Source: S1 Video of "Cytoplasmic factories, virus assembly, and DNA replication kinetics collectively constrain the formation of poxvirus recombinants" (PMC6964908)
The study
Vaccinia replicates its DNA in cytoplasmic structures called factories, each begun by a single infecting particle. The authors use light and electron microscopy to follow factories in infected cells and ask how their behaviour relates to virus development, DNA replication and recombination between co-infecting viruses.

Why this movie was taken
It is the live-cell part of a recombination experiment. BSC40 cells expressing eGFP-cro, a DNA-binding fluorescent protein used to follow virus DNA and factories, were co-infected with two viruses (VACV-pE/L-mCherry(t) and VACV-pmCherry-cro, MOI 2.5 each). Each virus carries only part of a DNA-binding mCherry-cro gene; recombination between them can rebuild the full gene, driven by an early-late promoter. Left panel: mCherry; right panel: eGFP-cro, same field. Both appear in inverted grey, so darker means more signal. The clock (h:min post-infection) runs from 02:00 to 06:35. EdU, not visible here, was added at 6 h to label new DNA after fixation. Spinning-disc confocal, 37 °C; frame interval not stated, no scale bar in the frames shown.

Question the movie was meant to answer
How do the factories move and interact over time, and does recombinant mCherry-cro signal appear, and if so when and where?

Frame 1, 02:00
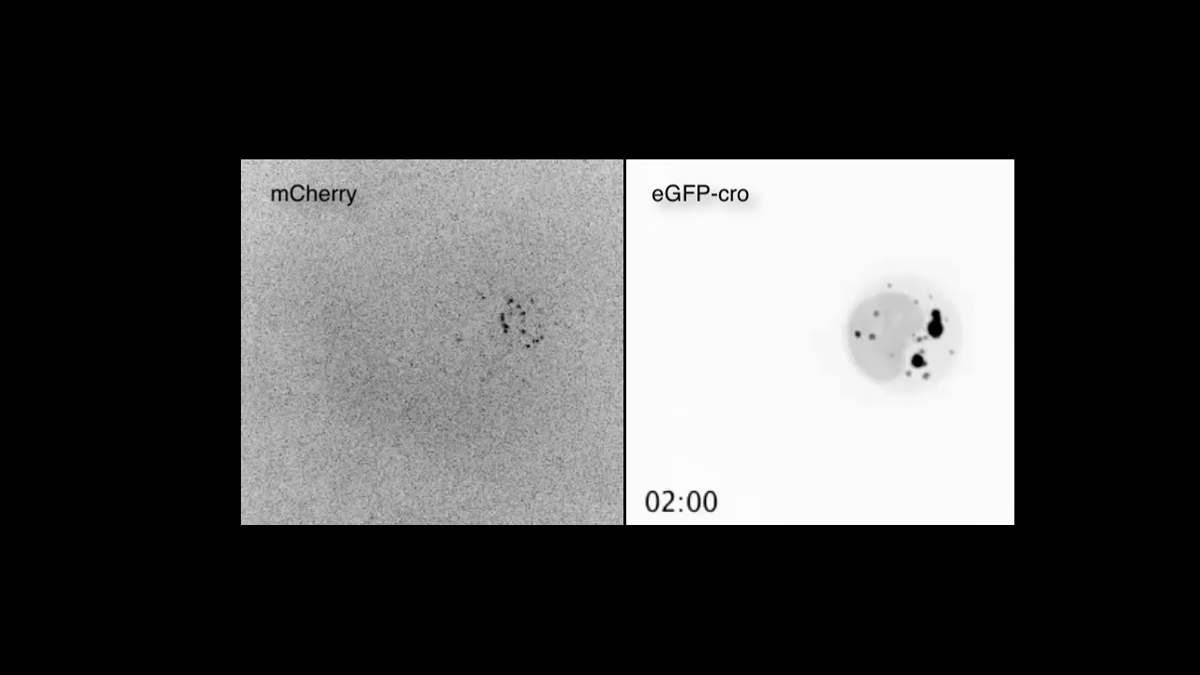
Vaccinia is a DNA virus that never uses the nucleus to replicate: each infecting core releases its genome into the cytoplasm, where viral enzymes copy it in a factory. Here the BSC40 cell makes eGFP-cro, which binds DNA without strong sequence preference, so it marks both host chromatin and viral DNA. At a combined MOI of 5, several particles, often of both viruses, should enter the cell and seed separate factories. Neither virus has a whole mCherry-cro gene; a recombinant can form only where their DNAs meet, and its product must then be transcribed, translated and matured before it shines.

At 2 h, eGFP-cro fills the indented nucleus with diffuse signal. Beside the indentation lie two intense cytoplasmic bodies, one with a lobe, and smaller foci are scattered around them and over the nucleus. The small foci are probably young factories, those over the nucleus perhaps lying above or below it. The large bodies could be advanced factories or pre-existing eGFP-cro aggregates; growth will help tell. The mCherry channel is mostly noise, with fine juxtanuclear puncta that do not reproduce the eGFP-cro pattern. They are probably autofluorescent endosomes or lysosomes, so there is no convincing recombinant signal yet.

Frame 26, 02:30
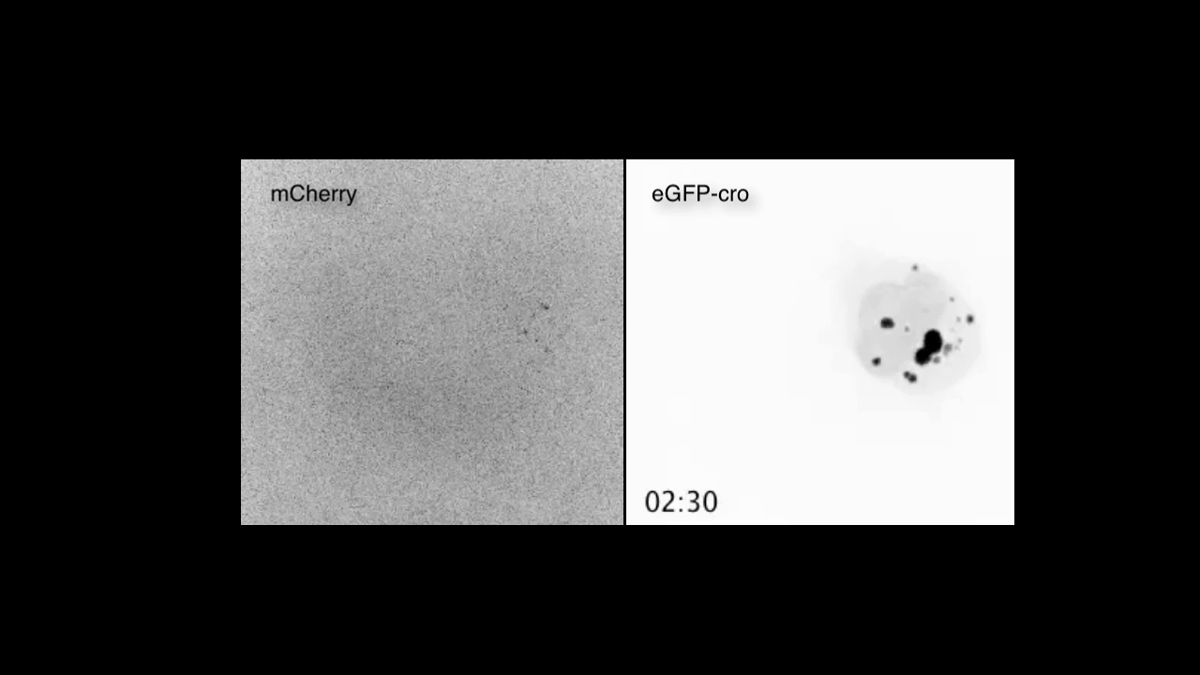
The infected cell is shifting eGFP-cro from its chromatin onto viral DNA. Over half an hour the nucleus pales by about 30% while the two largest bodies enlarge by about a quarter, and the signal summed over the cell does not fall, so bleaching alone cannot explain the nuclear loss. In other work eGFP-cro likewise leaves the nucleus for growing factories [PMC4985154]. Growth makes inert aggregates less likely, although saturation hides how much label each body gains and cell spreading also thins the nucleus.

The growing sites also collide. The two large bodies start apart beside the nucleus, touch by about 02:20, and stay pressed together at 02:30 with a waist between them, so this is contact without demonstrated mixing; the lobe on the larger one has rounded into it. Over the nucleus, a compact two-lobed focus has replaced what were probably two neighbours, and it then darkens, as expected if replicating DNA binds more eGFP-cro. Another pair now touches below the large bodies. Microtubule transport, crowding and the cell's own reshaping could each drive these encounters. In other work, ER membrane around factories can limit mixing after contact.

The mCherry puncta fade instead of building up, which fits bleaching autofluorescence; no recombinant signal appears.

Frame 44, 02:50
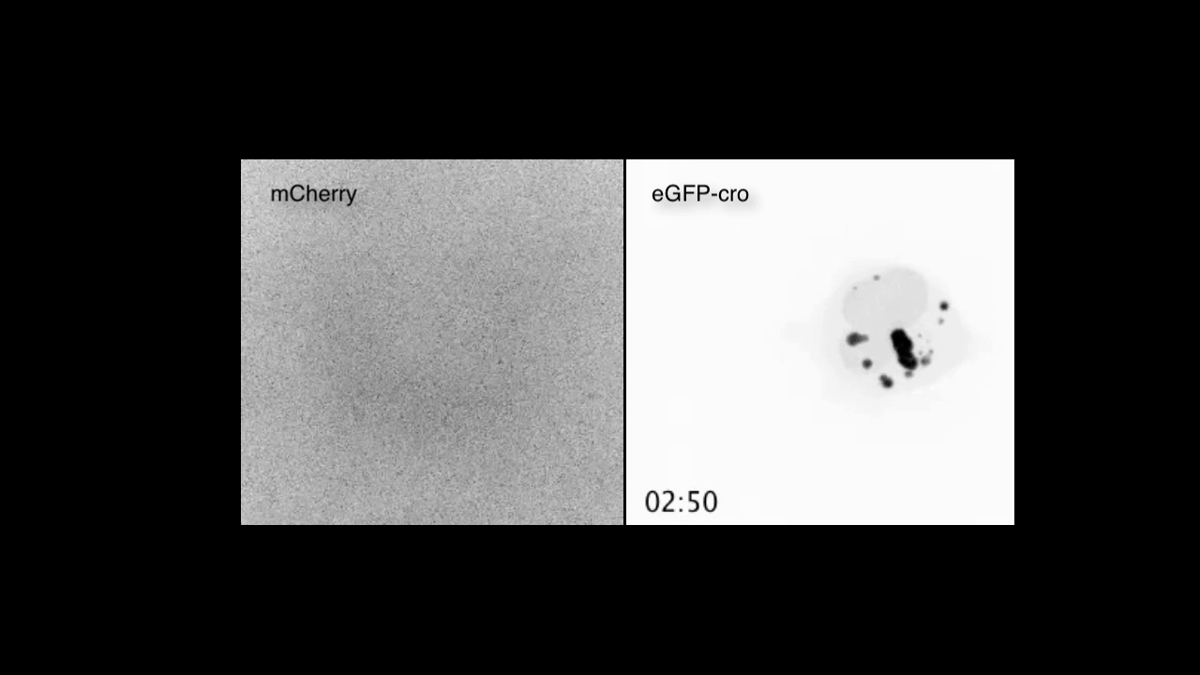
The infected cell is rearranging, carrying its viral DNA sites with it. The nucleus now appears as a compact oval, and the two prominent foci that overlay it lie beside it. This supports their being cytoplasmic factories seen in projection. Because most sites shift together, nuclear rotation or cell reshaping probably contributes more than independent transport of each one.

Contacts between sites vary in stability. The large pair swings round as a unit and its waist becomes shallower, leaving one elongated, lumpy body. That suggests tighter apposition or partial coalescence and some deformability, but saturation and a changed viewing angle could hide a boundary. The lower small pair separates slightly at 02:40, then touches again, so contact there did not mean fusion. The former two-lobed focus rounds up, then gains a tail where a small neighbour had been, probably a new contact.

The mCherry puncta are lost in the noise, and no recombinant signal has replaced them. DNA sites are meeting without detectable mCherry-cro so far.

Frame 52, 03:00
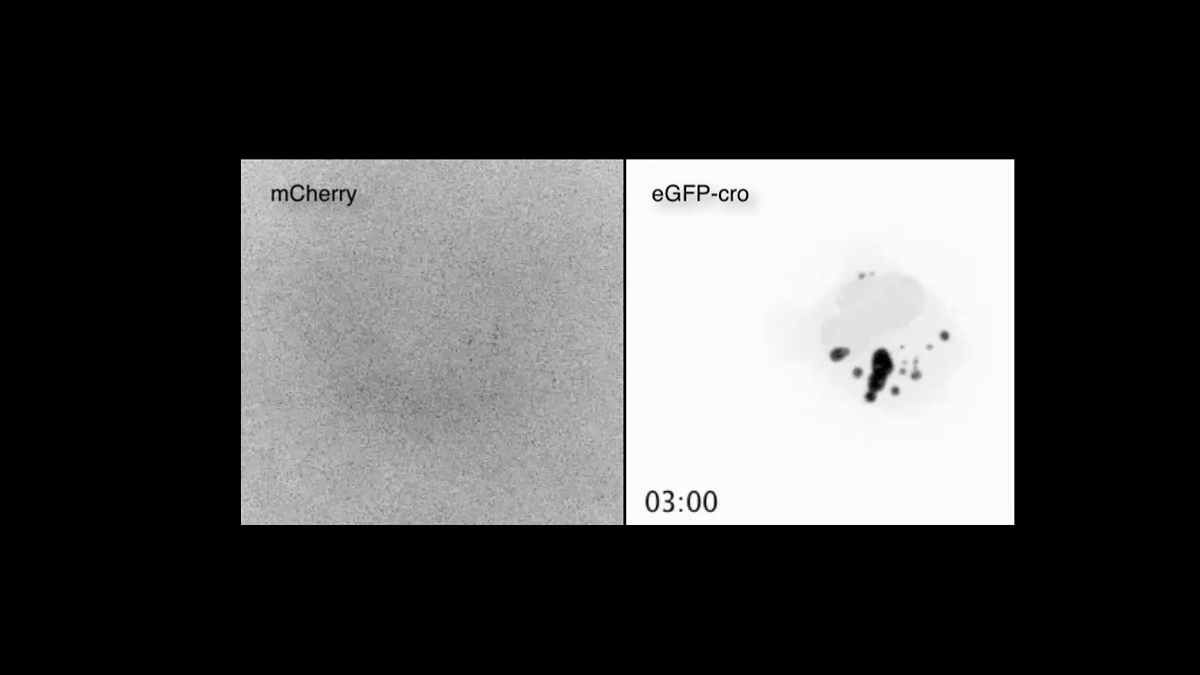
The viral DNA sites are swapping neighbours as the cell keeps reshaping. Most shift together away from the nucleus, but the large compound body moves more at its far end, pivoting toward the former small pair. A compact focus, probably from that pair, now abuts its tip, while the small focus that touched the tip is apparently the one now lying free. Touching sites can therefore part again, so contact is not commitment to fusion.

Pale gaps inside the large body suggest several units pressed together rather than one mixed mass, which weakens the coalescence reading. The tailed focus has become a shorter bean, perhaps through closer apposition. The cluster of faint foci beside the large body has spread out, so the sites do not simply converge.

The nucleus now looks broader and lobed, suggesting continued deformation or rotation.

A few faint mCherry puncta reappear near the nucleus but do not match the DNA sites. Bleaching alone therefore does not explain their earlier loss; movement through focus probably contributes. No recombinant signal is evident.

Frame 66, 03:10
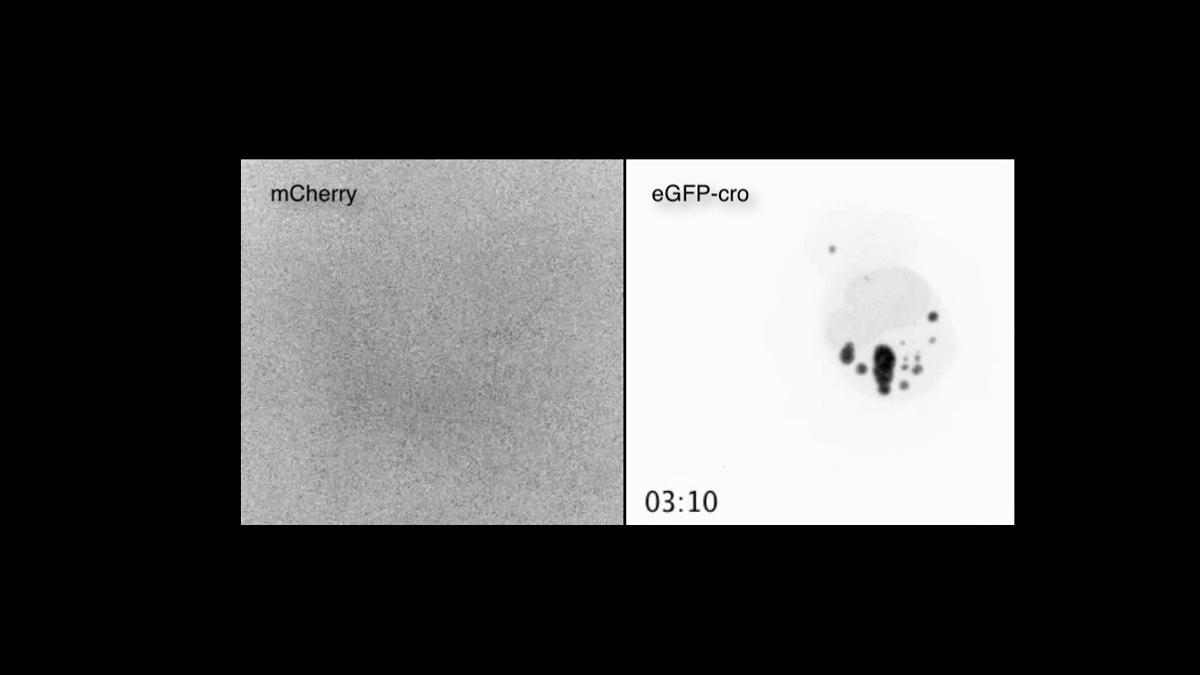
The infected cell pushes out a broad, thin lobe beyond the nucleus while its side extension retracts, and it carries viral DNA sites along. A small focus that sat at the nuclear edge now lies well out in the lobe. It is probably the brighter of the former pair there, moved by cytoplasmic flow or motor transport, and a faint streak at the nuclear rim may be its partner. So a site can move away from the main group as well as toward it.

The large body swings upright and becomes shorter and broader, and its tip focus now sits more snugly against it. Its mottled interior still favours several packed units over a uniform mass, though uneven DNA within one factory could look similar. The bean-shaped site also turns, bringing it nearer a neighbour without clear contact. The faint cluster beside the large body keeps its spacing, so local surroundings probably hold some sites in place.

No site has clearly grown, and no mCherry signal matches them.

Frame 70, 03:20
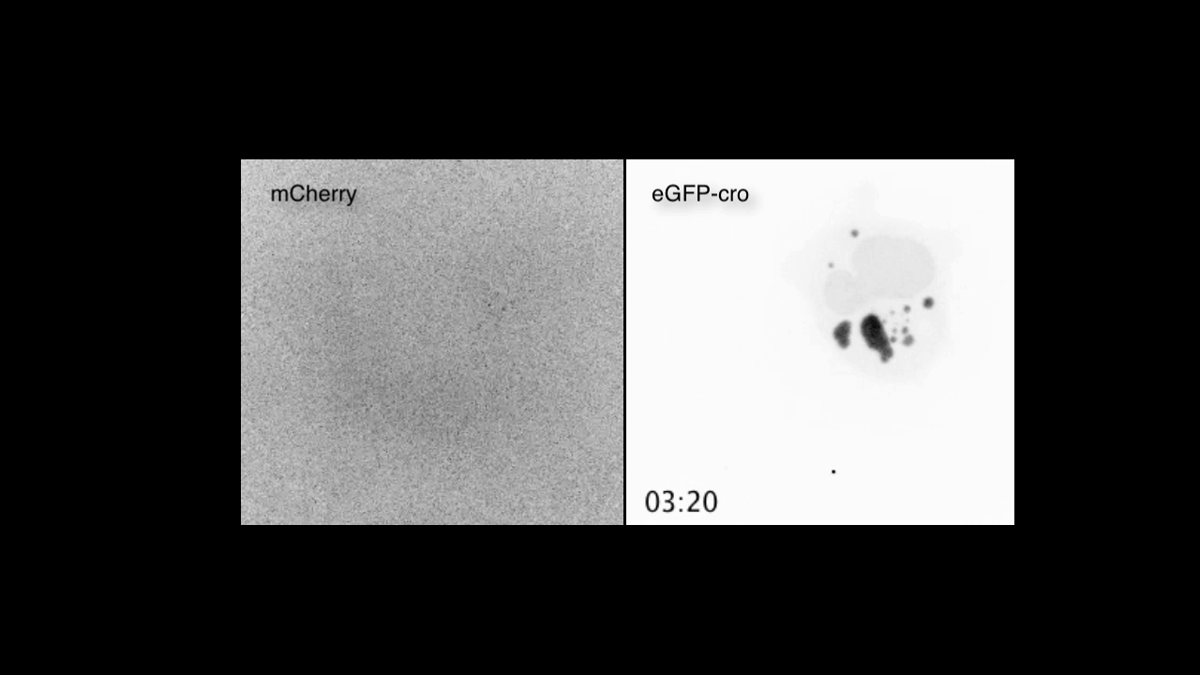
The infected cell's viral DNA sites are making new contacts. The bean-shaped site has gained a lobe where its round neighbour had been, so last interval's approach has probably ended in contact. The large body's tip is now knobbly and two-lobed, and the small free focus beside it is gone. That focus has probably rejoined the tip it seemed to leave earlier, which would make such contact reversible. Visible notches argue against complete mixing, and overlap in projection remains possible.

The cell has pulled in much of its thin lobe and spread sideways, while the nucleus shifts that way and is pinched into two unequal lobes. The outlying focus is now close to the nucleus, and a second faint one, perhaps the rim streak, lies clear of it. This favours cell reshaping over lone transport. The focus below the round site near the nuclear edge has probably moved inward towards the faint cluster.

The mCherry puncta lie in the juxtanuclear cytoplasm, off the DNA sites, so recombinant signal is still not evident.

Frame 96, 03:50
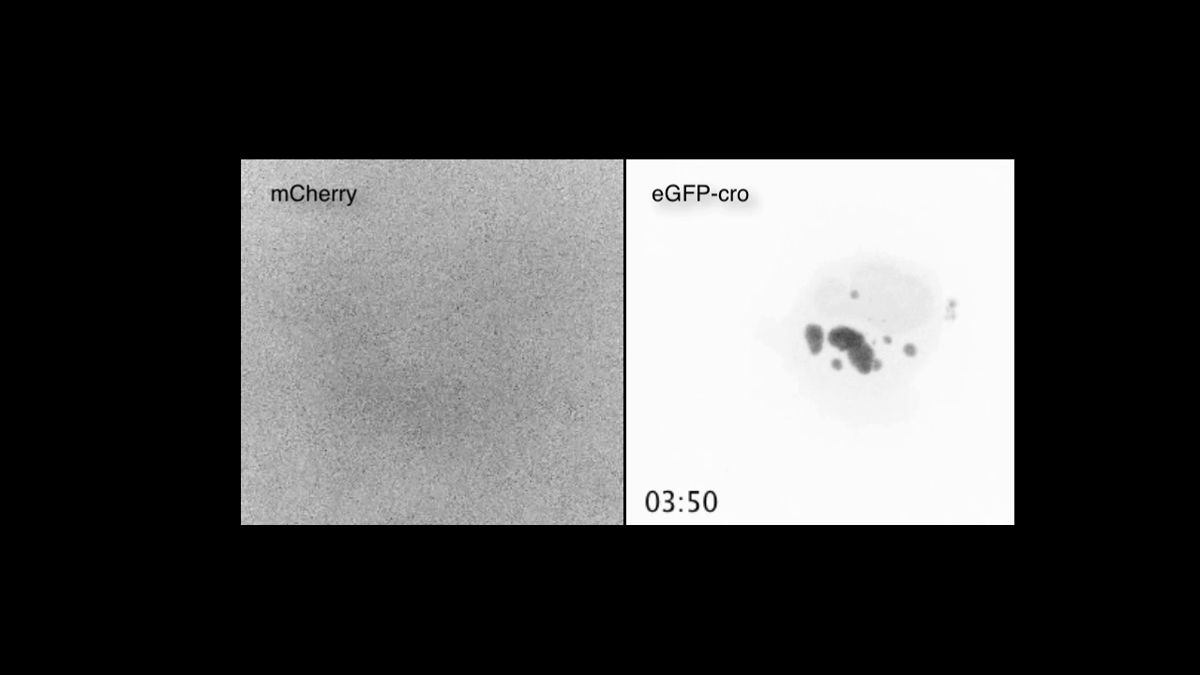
The viral factories keep growing, now mainly by broadening. The narrow tail of the large body has thickened into a lobe nearly as broad as the upper part, and the round site near the nuclear edge is wider but paler. The eGFP-cro summed over the factories hardly changes as their outlines expand and pale, so a similar amount of label is being spread over more DNA, over looser DNA, or over a flatter body; bleaching or focus could add to the paling. Expansion makes inert aggregates still less likely.

Contact is again reversible: one tip focus came free by 03:30 and remains separate. The larger site of the faint cluster has moved against the other flank, while several smaller foci there are lost, perhaps absorbed into the thickened lobe or out of focus. The large body now bends at a clear waist, so its parts still look incompletely mixed. The lobed site has smoothed towards an oval, suggesting closer apposition.

An outlying focus sits over the nuclear cleft. A clump of signal appears by 03:40 just beyond the cell's faint edge, so it is probably not a factory of this cell. mCherry puncta fade, with no recombinant signal.

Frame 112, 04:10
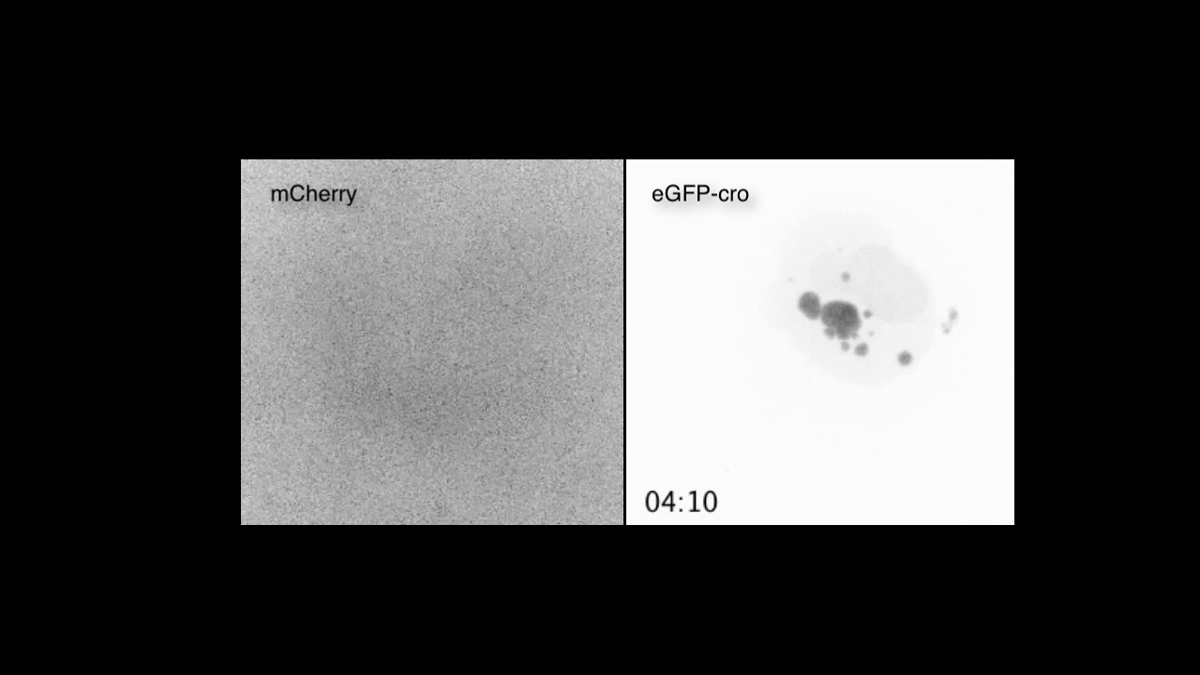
The largest viral factory complex is compacting as the infected cell reshapes. Its bend smooths by 04:00, and by 04:10 the long tail is lost and one broad, rounded body remains. Its two main parts have probably been pressed together or partly merged, but since the body covers no more area and is no darker, the tail could instead have tilted beneath it. A knobbly lower edge and mottled interior mean full mixing is unproven.

As the tail shortens, the focus at its tip is left behind and separates, while the free focus near the other flank probably docks again. The oval site now touches, or nearly touches, the main body, whereas the round site moves farther away. Contacts thus form and break independently, even as the cell spreads a thin lobe beyond its nucleus and then becomes rounder in outline.

The marginal clump largely stays put, so it may lie outside this cell. No mCherry-cro signal accompanies the closer packing, so recombinant protein, if being made, remains below detection.

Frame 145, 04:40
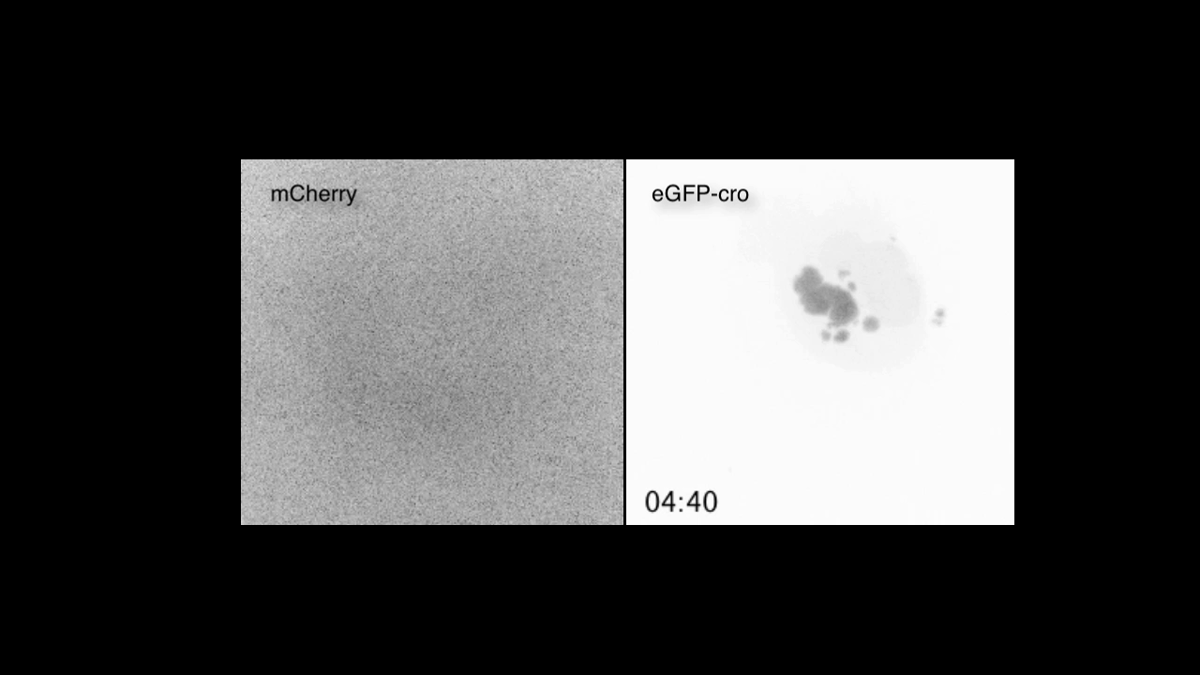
The largest viral factories are gathering into one complex while keeping separate identities. By 04:20 the rounded main body has opened into two lobes with a cleft, and the oval site is joined to one end. At 04:30 three rounded units form a chain, and by 04:40 they are packed more broadly together, with notches still marking the joins. The compact shape at 04:10 was therefore more likely folding or tilting than merging. Retained boundaries fit a barrier such as ER membrane, although stiff, crowded DNA could also slow mixing.

The complex covers more area but pales, as do the separate sites, consistent with continued replication and loosening diluting eGFP-cro; bleaching may contribute. The round site, previously receding, returns mostly after 04:30 and ends near the complex without touching it. Two small foci below stay distinct, so closeness alone does not cause absorption.

The nucleus is again notched and the cell spreads a thin lobe, so reshaping probably helps press factories together. No mCherry-cro signal is detectable, even with broader factory contact.

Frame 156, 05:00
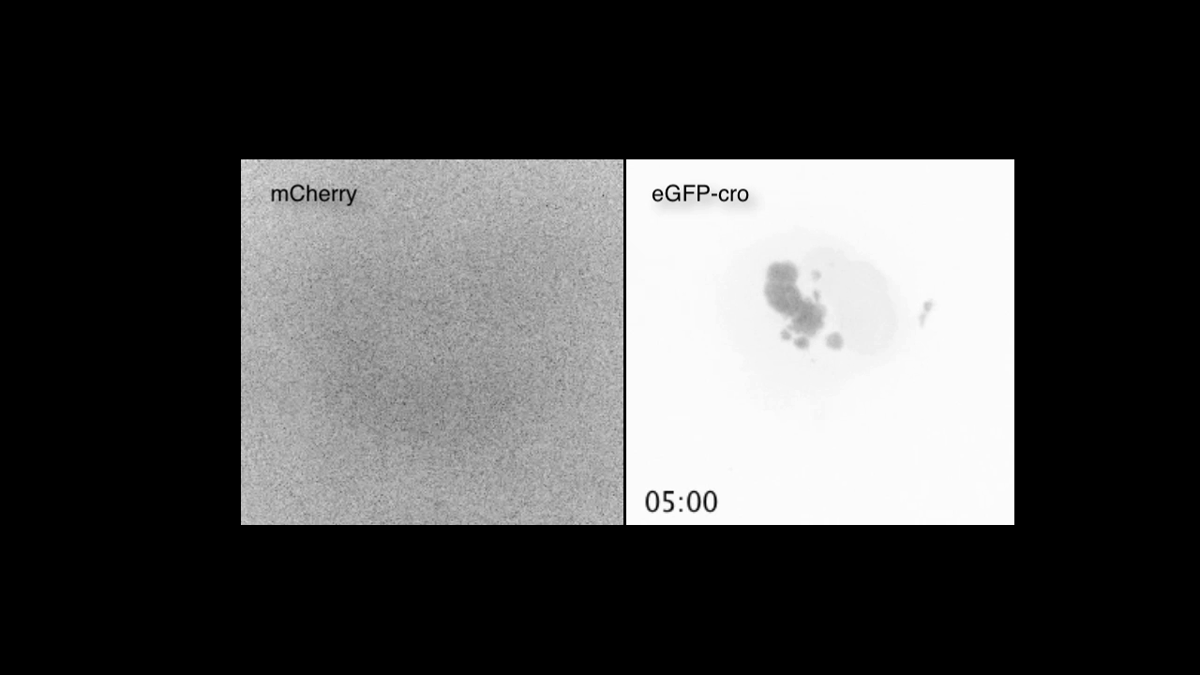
The three large viral factories stay linked as the cell pulls their complex out into a longer, bent chain. By 04:50 the compact cluster has straightened, and at 05:00 the two upper units press together along a broader, shallower join while a waist still sets off the lower one. Units that slide and pivot yet keep their outlines behave like soft, adherent bodies, so the closer packing at 04:40 did not commit them to mixing. The cell spreads on the complex's side at the same time, so stretching of the cytoplasm probably helps unfold it.

Small sites show the same reversibility. The two between the complex and the nucleus close into one elongated body by 04:50, then separate again. Below, the larger small focus touches the lowest factory at 04:50 but is barely separate by 05:00.

Factory signal pales slightly further, compatible with continued dilution or bleaching. Averaged over all the factories, mCherry at 05:00 is marginally above the neighbouring cytoplasm, but it shows no factory pattern, so recombinant mCherry-cro cannot yet be called, three hours after factory sites were first seen.

